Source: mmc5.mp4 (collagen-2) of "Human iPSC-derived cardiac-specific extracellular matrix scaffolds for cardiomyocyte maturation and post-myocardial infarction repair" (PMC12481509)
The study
The authors grow cardiomyocytes made from human induced pluripotent stem cells (line DF19-9-11T.H) on aligned, decellularised matrix sheets laid down by three kinds of fibroblast, or on collagen-I-coated cover glass, and compare the cells' structure and function.

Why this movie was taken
It is one of three videos labelled collagen, taken to be the non-aligned collagen-I cover glass group, filmed after 7 days of culture. Such videos were analysed by digital image correlation, which tracks small image patches between frames to calculate deformation (strain) and beating rate; only in-plane motion was measured. Single panel; it looks like transmitted light, with no fluorescent marker stated (the methods call the videos confocal). Analysed images were about 704 x 532 µm, but this file has a different shape, so its scale is uncertain. Frame interval is not given; many frames are repeats. The opening frame is darker than the last, reason not stated.

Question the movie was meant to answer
Do the cells on collagen-coated glass move, and if so where, how much, how often and in what direction?

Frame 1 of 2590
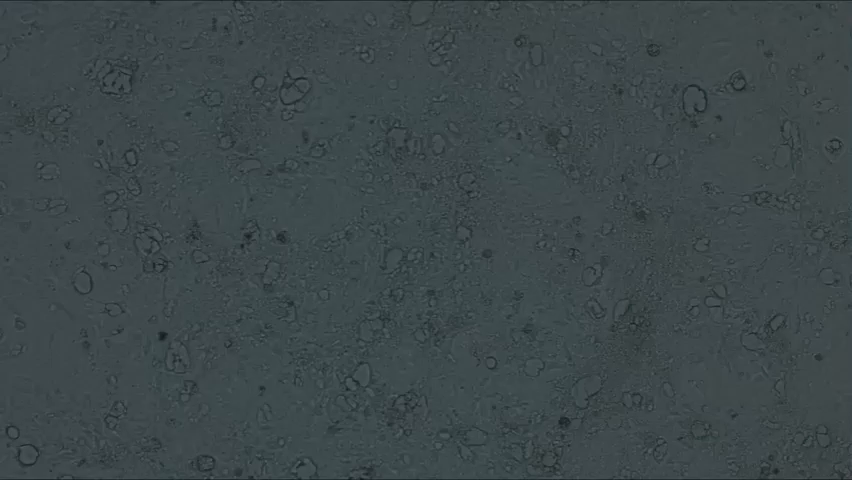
Cardiomyocytes made from human iPSCs have spent seven days on collagen-I-coated glass, and here they appear as a flat, largely continuous layer with faint borders. Scattered over or within it are round to oval bodies with sharp refractile outlines, single and clustered, probably vacuoles or blisters in the layer or rounded, loosely attached cells; the small dark ones may be dead cells or debris. Fine granular texture fills the areas between, but the cells share no obvious long axis, as expected on a coating without aligned fibres.

In such cells generally, an action potential opens L-type calcium channels, calcium released from the sarcoplasmic reticulum adds to that entry, and myosin pulls on actin until calcium is pumped away. Gap junctions can spread the beat between neighbours, while integrins anchor the cells to collagen. These cells are typically immature and often fire spontaneously; rigid glass resists their shortening, and disordered myofibrils would pull in different directions.

The movie asks whether that machinery moves this layer, and how regularly and in which direction. One still cannot show whether the cells are relaxed, contracting or quiescent, and the dim, low-contrast image hides sarcomeres. The refractile outlines and granules will serve as natural markers of any pull.

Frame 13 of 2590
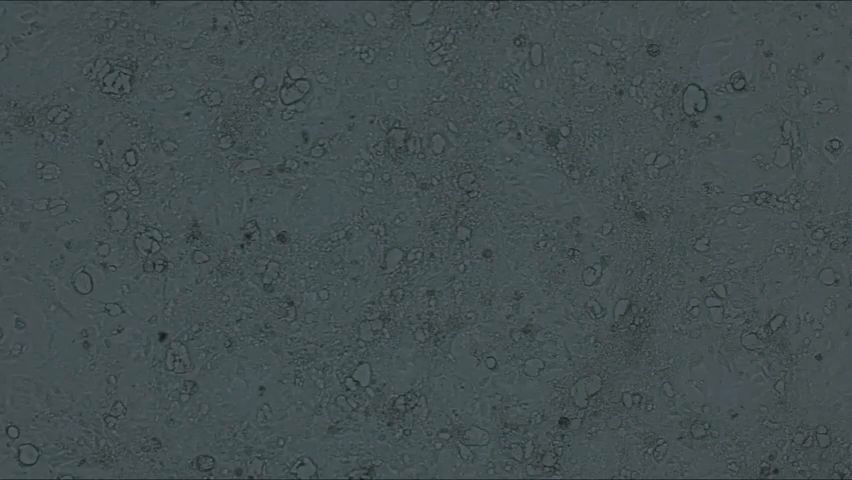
The cardiomyocyte layer shows no visible beat over this interval. The refractile bodies, their clusters and the granules between them keep the same positions and spacing, so no patch of cells has measurably pulled on its neighbours. The whole field brightens evenly, which reflects exposure or a video fade-in, not a change in the cells.

With the frame interval unknown and many frames repeated, twelve frames may cover only a fraction of a beat cycle. The cells could simply be in diastole, with cytosolic calcium low and myosin mostly detached from actin, while the pacemaking currents drift toward the next action potential. Alternatively, they may be contracting too weakly against rigid glass to displace these markers, or may not be firing at all. The still layer does suggest that its attachment to the collagen is stable here, giving a resting reference against which any later contraction can be judged.

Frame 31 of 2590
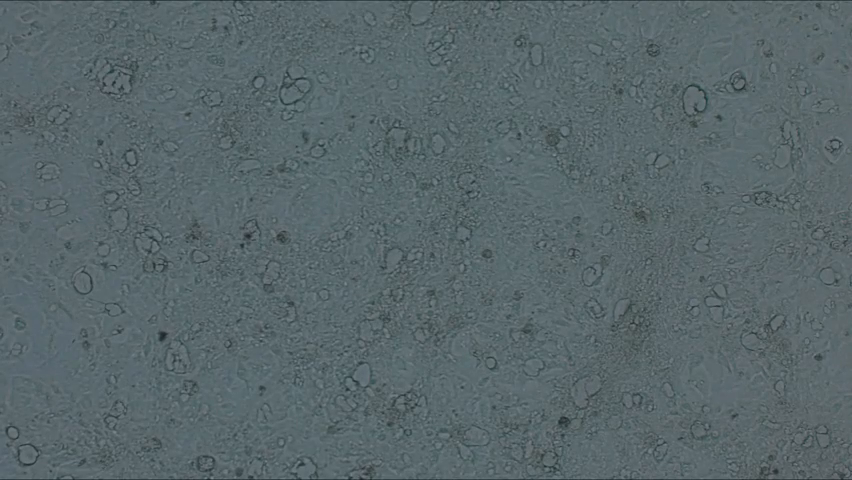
The cardiomyocyte layer contracts and relaxes once in this interval, so its cells are mechanically active. Just after frame 13 the flat, thinly spread area above the lobed refractile body is drawn away from it, toward the pointed and angular bodies beside the crowded granular patch. The shift is only about a thousandth of the field's width, holds through about frame 21, and has mostly reversed by frame 31. The divided refractile body moves the same way by roughly half as much, while the small cell with a thin tapering process hardly moves.

A rapid pull, brief hold and recoil that differs from place to place is what a cardiac twitch produces, whereas stage movement would carry the whole field together. Probably an action potential raised calcium, myosin shortened some cells, and softer or weaker neighbours were stretched until calcium was pumped away.

As the exposure or fade-in continues, granular, probably more crowded patches can be told from smoother areas. The smooth area moves with the beat, so it is mechanically joined to contracting cells, although it may be towed passively.

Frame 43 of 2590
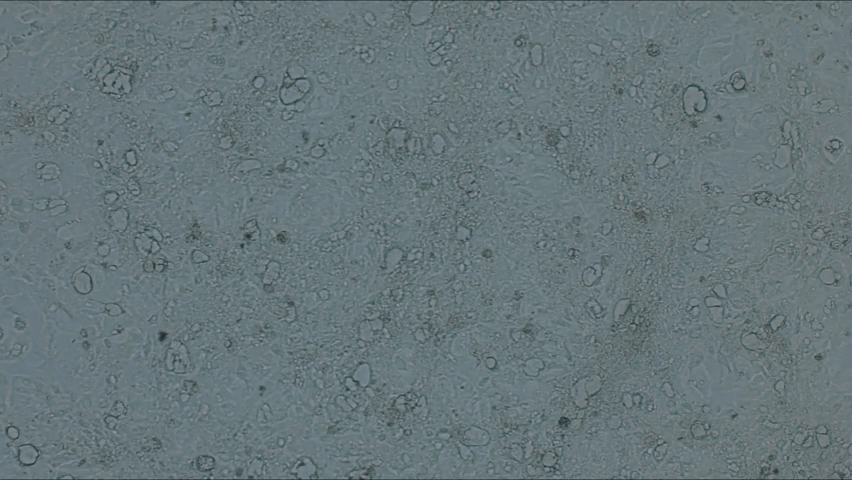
The cardiomyocyte layer finishes relaxing and rests through this interval. The flat area that was pulled away from the lobed refractile body drifts back through the last small part of its excursion and then holds still, as do the petal-like cluster, its rounded neighbours and the crowded granular patch. A fast recoil followed by a slow tail is typical of cardiomyocytes, where calcium removal and cross-bridge detachment probably finish later than the main drop in force. The layer therefore sits in diastole here rather than being inactive, and the field-wide brightening carries no sign of contraction.

The clearer image does refine one earlier suggestion: at least some smooth areas contain faint curved and elongated outlines, which favours thinly spread cells over bare glass. They could be flattened cardiomyocytes or the non-myocytes that often persist in iPSC cardiac cultures. If they are poorly coupled non-myocytes, they would probably slow a spreading beat and add passive resistance, but their identity cannot be judged without a marker.

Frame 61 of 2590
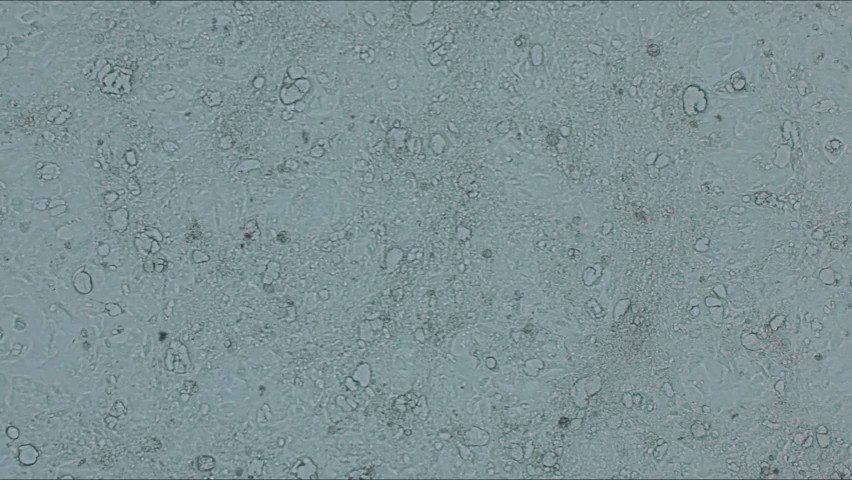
The cardiomyocyte layer stays in diastole. The divided refractile body, the tapering-process cell and the crowded granular patch beside them keep their outlines and separations, with no new pull through frame 61. Having contracted once already, the cells are probably between action potentials, with cytosolic calcium low and pacemaking currents slowly depolarising them. The rest has now lasted longer than the contraction did, but one beat gives no rate. Brightness has nearly levelled off.

The refractile bodies also do not drift or rotate relative to the flat cells. Several followed the earlier twitch and returned with it, which favours structures within the layer, such as vacuoles or blisters, or rounded cells that are still attached, over freely floating cells. Their steady outlines give no sign of swelling or collapse.

The recoil to nearly the same positions suggests that passive elasticity and adhesions to the collagen reset the layer's length. Calcium or voltage recording would be needed to show the electrical trigger itself.

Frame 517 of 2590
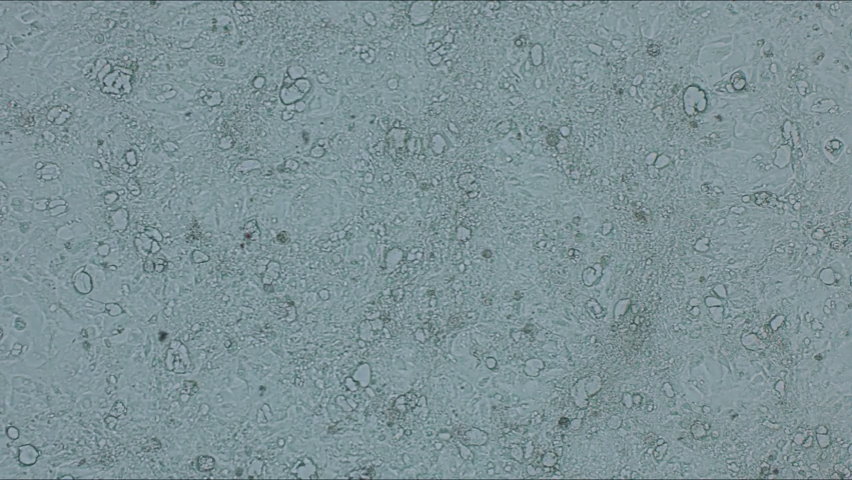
The cardiomyocytes beat spontaneously and regularly, contracting eight times in this interval at about one beat every 58 frames, and frame 517 catches them in diastole. Each beat rises within 5 to 10 frames, lasts roughly 12 to 20, then recoils and rests. A steady rhythm without described pacing suggests a persistent internal pacemaker, as is common in immature iPSC-derived cardiomyocytes.

Each time, the flat area above the lobed refractile body is drawn toward the pointed and angular bodies, widening its gap from the lobed body by about 3%. The divided body follows more weakly, while the petal-like cluster and tapering-process cell scarcely move. The same places move in the same directions at each beat, so the pull reflects a fixed arrangement of contracting cells, adhesions and passive areas.

The layer returns to almost the same resting position after each twitch, with no visible creep, tearing or detachment. Refractile bodies that move and return with the beat belong to the layer or are attached to it. The crisper granules are better explained by focus or video encoding than by myofibril maturation.

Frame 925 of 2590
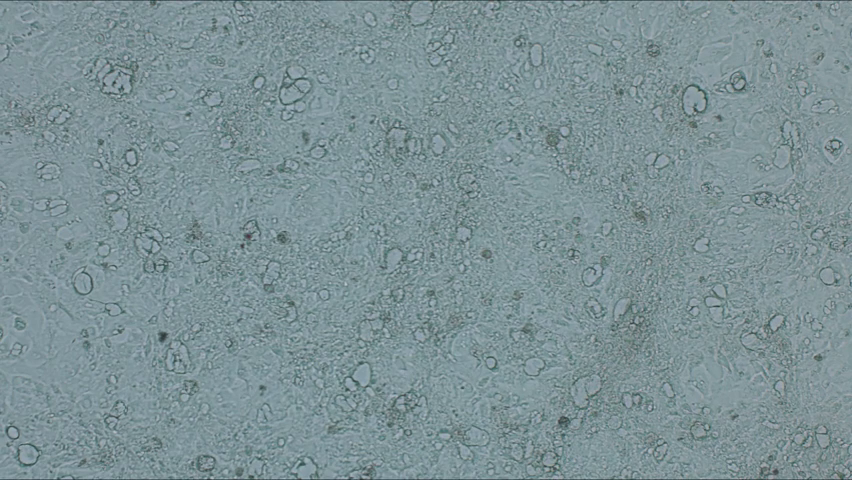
The cardiomyocyte layer keeps beating at the same strength, with eight more contractions, and frame 925 catches it early in the last of them. Most spacings are 55 to 60 frames; one is about 46, with a shortened rest, and could be an early beat but may equally be a gap in the recording.

The pull has no single direction. The angular and pointed bodies beside the granular patch move toward the curved refractile body, which moves slightly toward them, so the cells between shorten by about 2%. Nearby, the flat area is drawn away from the lobed body and stretches, while elsewhere in the layer patches move along quite different axes. Overall the shifts show almost no common axis, as expected for cells on collagen without aligned fibres: shortening of one group is paid for by stretch of its neighbours, so little adds up across the layer.

Such small shortening fits cells anchored to rigid glass; in iPSC cardiomyocytes on gels, stiffer substrates reduce whole-cell contraction while individual sarcomeres stay active (PMC13574337). The resting layout is unchanged, so repeated loading has not visibly loosened the cells.

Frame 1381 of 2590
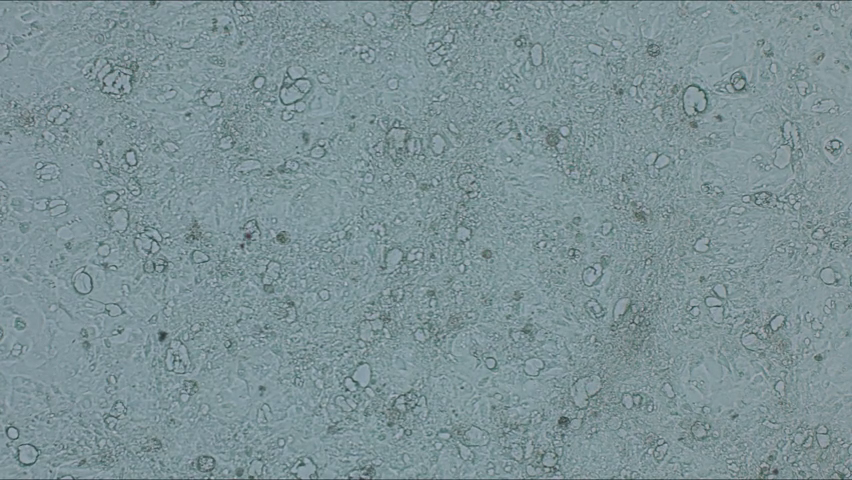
The cardiomyocyte layer contracts eight more times, and at frame 1381 it is already relaxing from the last of them. The rhythm is again close to one beat per 58 frames, apart from one spacing of about 42. The latest contraction also looks only about half as long as usual. Early beats or briefer calcium release could do this, but an otherwise constant rhythm makes missing frames more likely.

The pattern of pull repeats: the flat area above the lobed body slides toward the angular and pointed bodies and returns, the divided body follows, and the petal-like cluster and tapering-process cell barely move. The still places are probably strongly anchored, balanced between opposing pulls, or far from strong myocytes; the movie cannot separate these.

At rest, the layer has not remodelled visibly over this interval. Bodies keep their diastolic separations, so neither creep nor loss of adhesion builds up over these beats. The refractile bodies also neither swell nor collapse, so if they are vacuoles or blisters, their fluid volume is steady on this timescale.

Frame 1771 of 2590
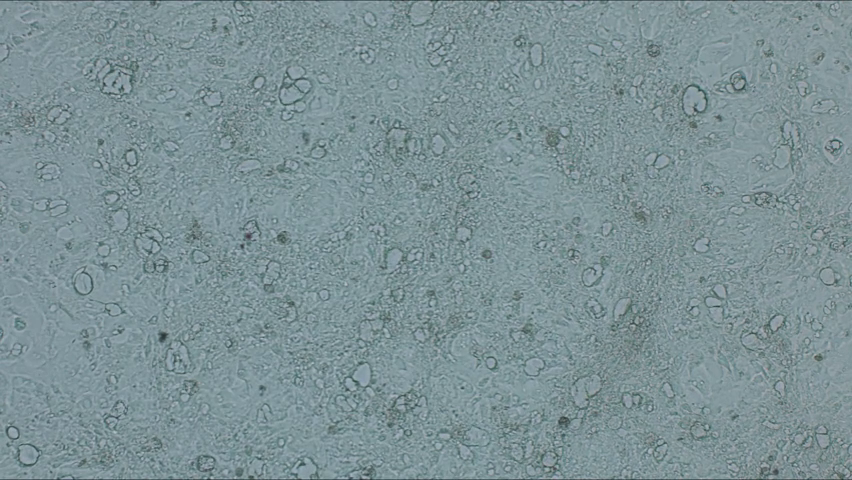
The cardiomyocyte layer contracts seven more times and is near full contraction at frame 1771. After one short spacing of about 41 frames, in step with the cut-short beat before it, the interval settles at 58 to 59 frames, a very steady rhythm.

Strongly moving patches across the layer start within about the same five frames, and no wave can be followed from one side to the other. That suggests the cells share one pacemaker through electrical coupling, probably gap junctions. Propagation is not excluded: stem-cell-derived cardiomyocytes can conduct at about 5 cm/s (PMC9031673), fast enough to cross a field under a millimetre wide in a few hundredths of a second.

The smooth area next to the granular strands does move, sliding toward the angular and pointed bodies at each beat, so force reaches it whether or not it contracts itself. The dark granular body and its small clear neighbour travel together and return, so they are fixed to the layer; if the dark one is a dead cell, it remains stuck there. At rest nothing has crept, and no obvious wave of rounding or shedding appears.

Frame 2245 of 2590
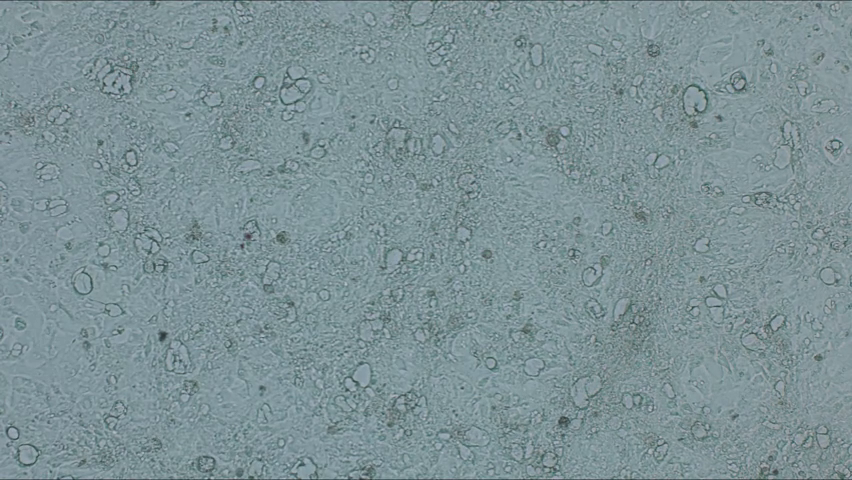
The cardiomyocyte layer contracts another eight times, every 55 to 60 frames, and frame 2245 catches it starting to relax from the last. Peak displacement is as large as in the first beats, so the cells show no mechanical fatigue, strengthening or rundown over the recording. That implies calcium cycling and energy supply are keeping pace with this rhythm, although neither is measured here.

The geometry of the pull is also preserved. The flat area above the lobed body and the divided body shift toward the angular and pointed bodies, the gap below the curved body narrows, and all recoil. Such repeatability suggests stable adhesions and a stable arrangement of contracting and passive cells, since slipping attachments would change the pattern or leave an offset at rest.

The crowded granular patch looks slightly softer than in relaxed frames. Contraction may thicken its cells and alter refraction, but focus or video compression could do the same. In-plane tracking would largely miss such thickening, so the measured shortening need not capture the whole twitch.

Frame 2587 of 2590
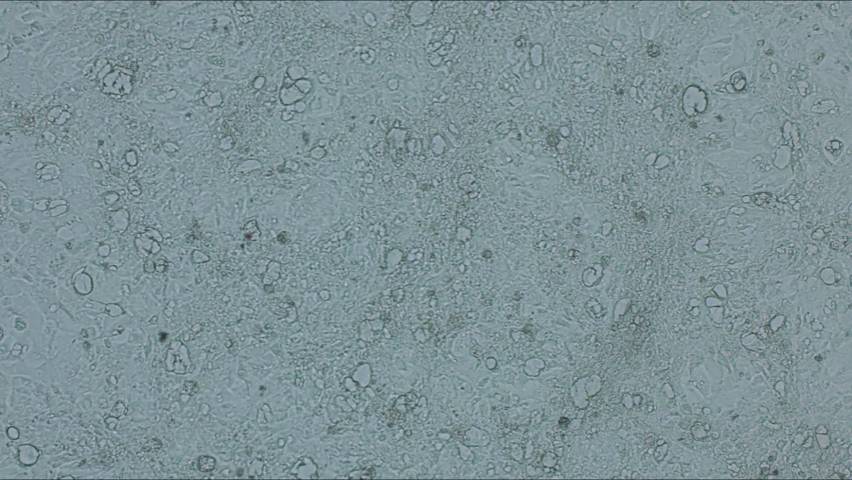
The cardiomyocyte layer contracts six more times, and the movie ends with it held in contraction. The beats come every 52 to 60 frames and reach the same displacement as at the start. At frame 2587 the pointed body has again moved toward the curved body above the crowded granular patch, while the flat area has pulled away from the lobed body below.

The cells on this coating therefore beat spontaneously, rhythmically and nearly together, but each twitch displaces them very little: even the strongest patches move only about a thousandth of the field's width, and gaps between neighbouring bodies change by about 2 to 3%. Directions differ from patch to patch and largely cancel. Rigid glass, immature myofibrils and unaligned cells could each keep this motion small, and the movie alone cannot rank them.

Each relaxation restores nearly the same layout, so beating leaves no visible lasting deformation or detachment. Without the frame interval, the steady spacing cannot be turned into beats per minute. Calcium imaging could show whether the calcium signal is as synchronous as the motion.

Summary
Cardiomyocytes made from human iPSCs form a flat, unaligned layer on what is taken to be collagen-I-coated glass, and they beat throughout the movie. In such cells generally, each action potential lets in calcium, the sarcoplasmic reticulum releases more, and myosin pulls on actin until calcium is removed. Gap junctions can spread the beat, while adhesions to rigid glass oppose shortening.

From frames 1 to about 60 the whole field brightens, an exposure change or fade-in that says nothing about the cells. The first contraction begins between about frames 11 and 16, and 46 occur in all. Each rises within 5 to 10 frames, usually lasts 12 to 20, recoils quickly and is followed by rest. Peak displacement stays constant, and the layer shows no visible creep, tearing or detachment. The level kymograph bands carry faint repeated ticks that coincide with these beats.

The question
The cells do move. Most of the layer shifts in time with the beat, about half of it clearly and about a sixth strongly. The largest motion is beside the lower crowded granular strand, where the flat area above the lobed body shifts by about a thousandth of the field's width (roughly 1 µm if the field were about 700 µm wide, which is uncertain). The gap between the angular and curved bodies shortens by about 2%, and the flat area stretches away from the lobed body by about 3%.

The typical interval is 58 file frames, and 42 of 45 lie between about 51 and 60. Three shorter ones (41 to 46) could be early beats but probably reflect missing frames. The unknown frame interval prevents a rate in beats per minute. Directions repeat from beat to beat at each place but share no common axis across the layer. Two other movies labelled collagen also beat, about every 55 and 40 file frames, so this layer is not unusual in being active.

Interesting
1. Strongly moving patches begin to contract within about the same five frames, yet pull in different directions. The cells therefore seem electrically coupled but mechanically disordered, probably because nothing aligns their myofibrils. I am confident of the timing at this resolution and of the mixed directions, less so of the cause. Faster calcium imaging and sarcomere staining would test this.

2. Flat, smooth areas beside crowded granular patches move as much as any part of the layer. They may contract themselves or be towed by neighbours, and could hold non-myocytes. I am confident that they move, but not of their identity. Troponin T, vimentin and connexin-43 staining with calcium imaging would test this.

3. Many clear, sharply outlined bodies, some divided or petal-like, neither drift nor visibly swell, and several move and return with each beat. They could be vacuoles, fluid blisters under the layer or attached rounded cells, perhaps reflecting stress. I am fairly sure that they are attached, but unsure what they are. Membrane dye with confocal z-stacks and viability staining would distinguish these.

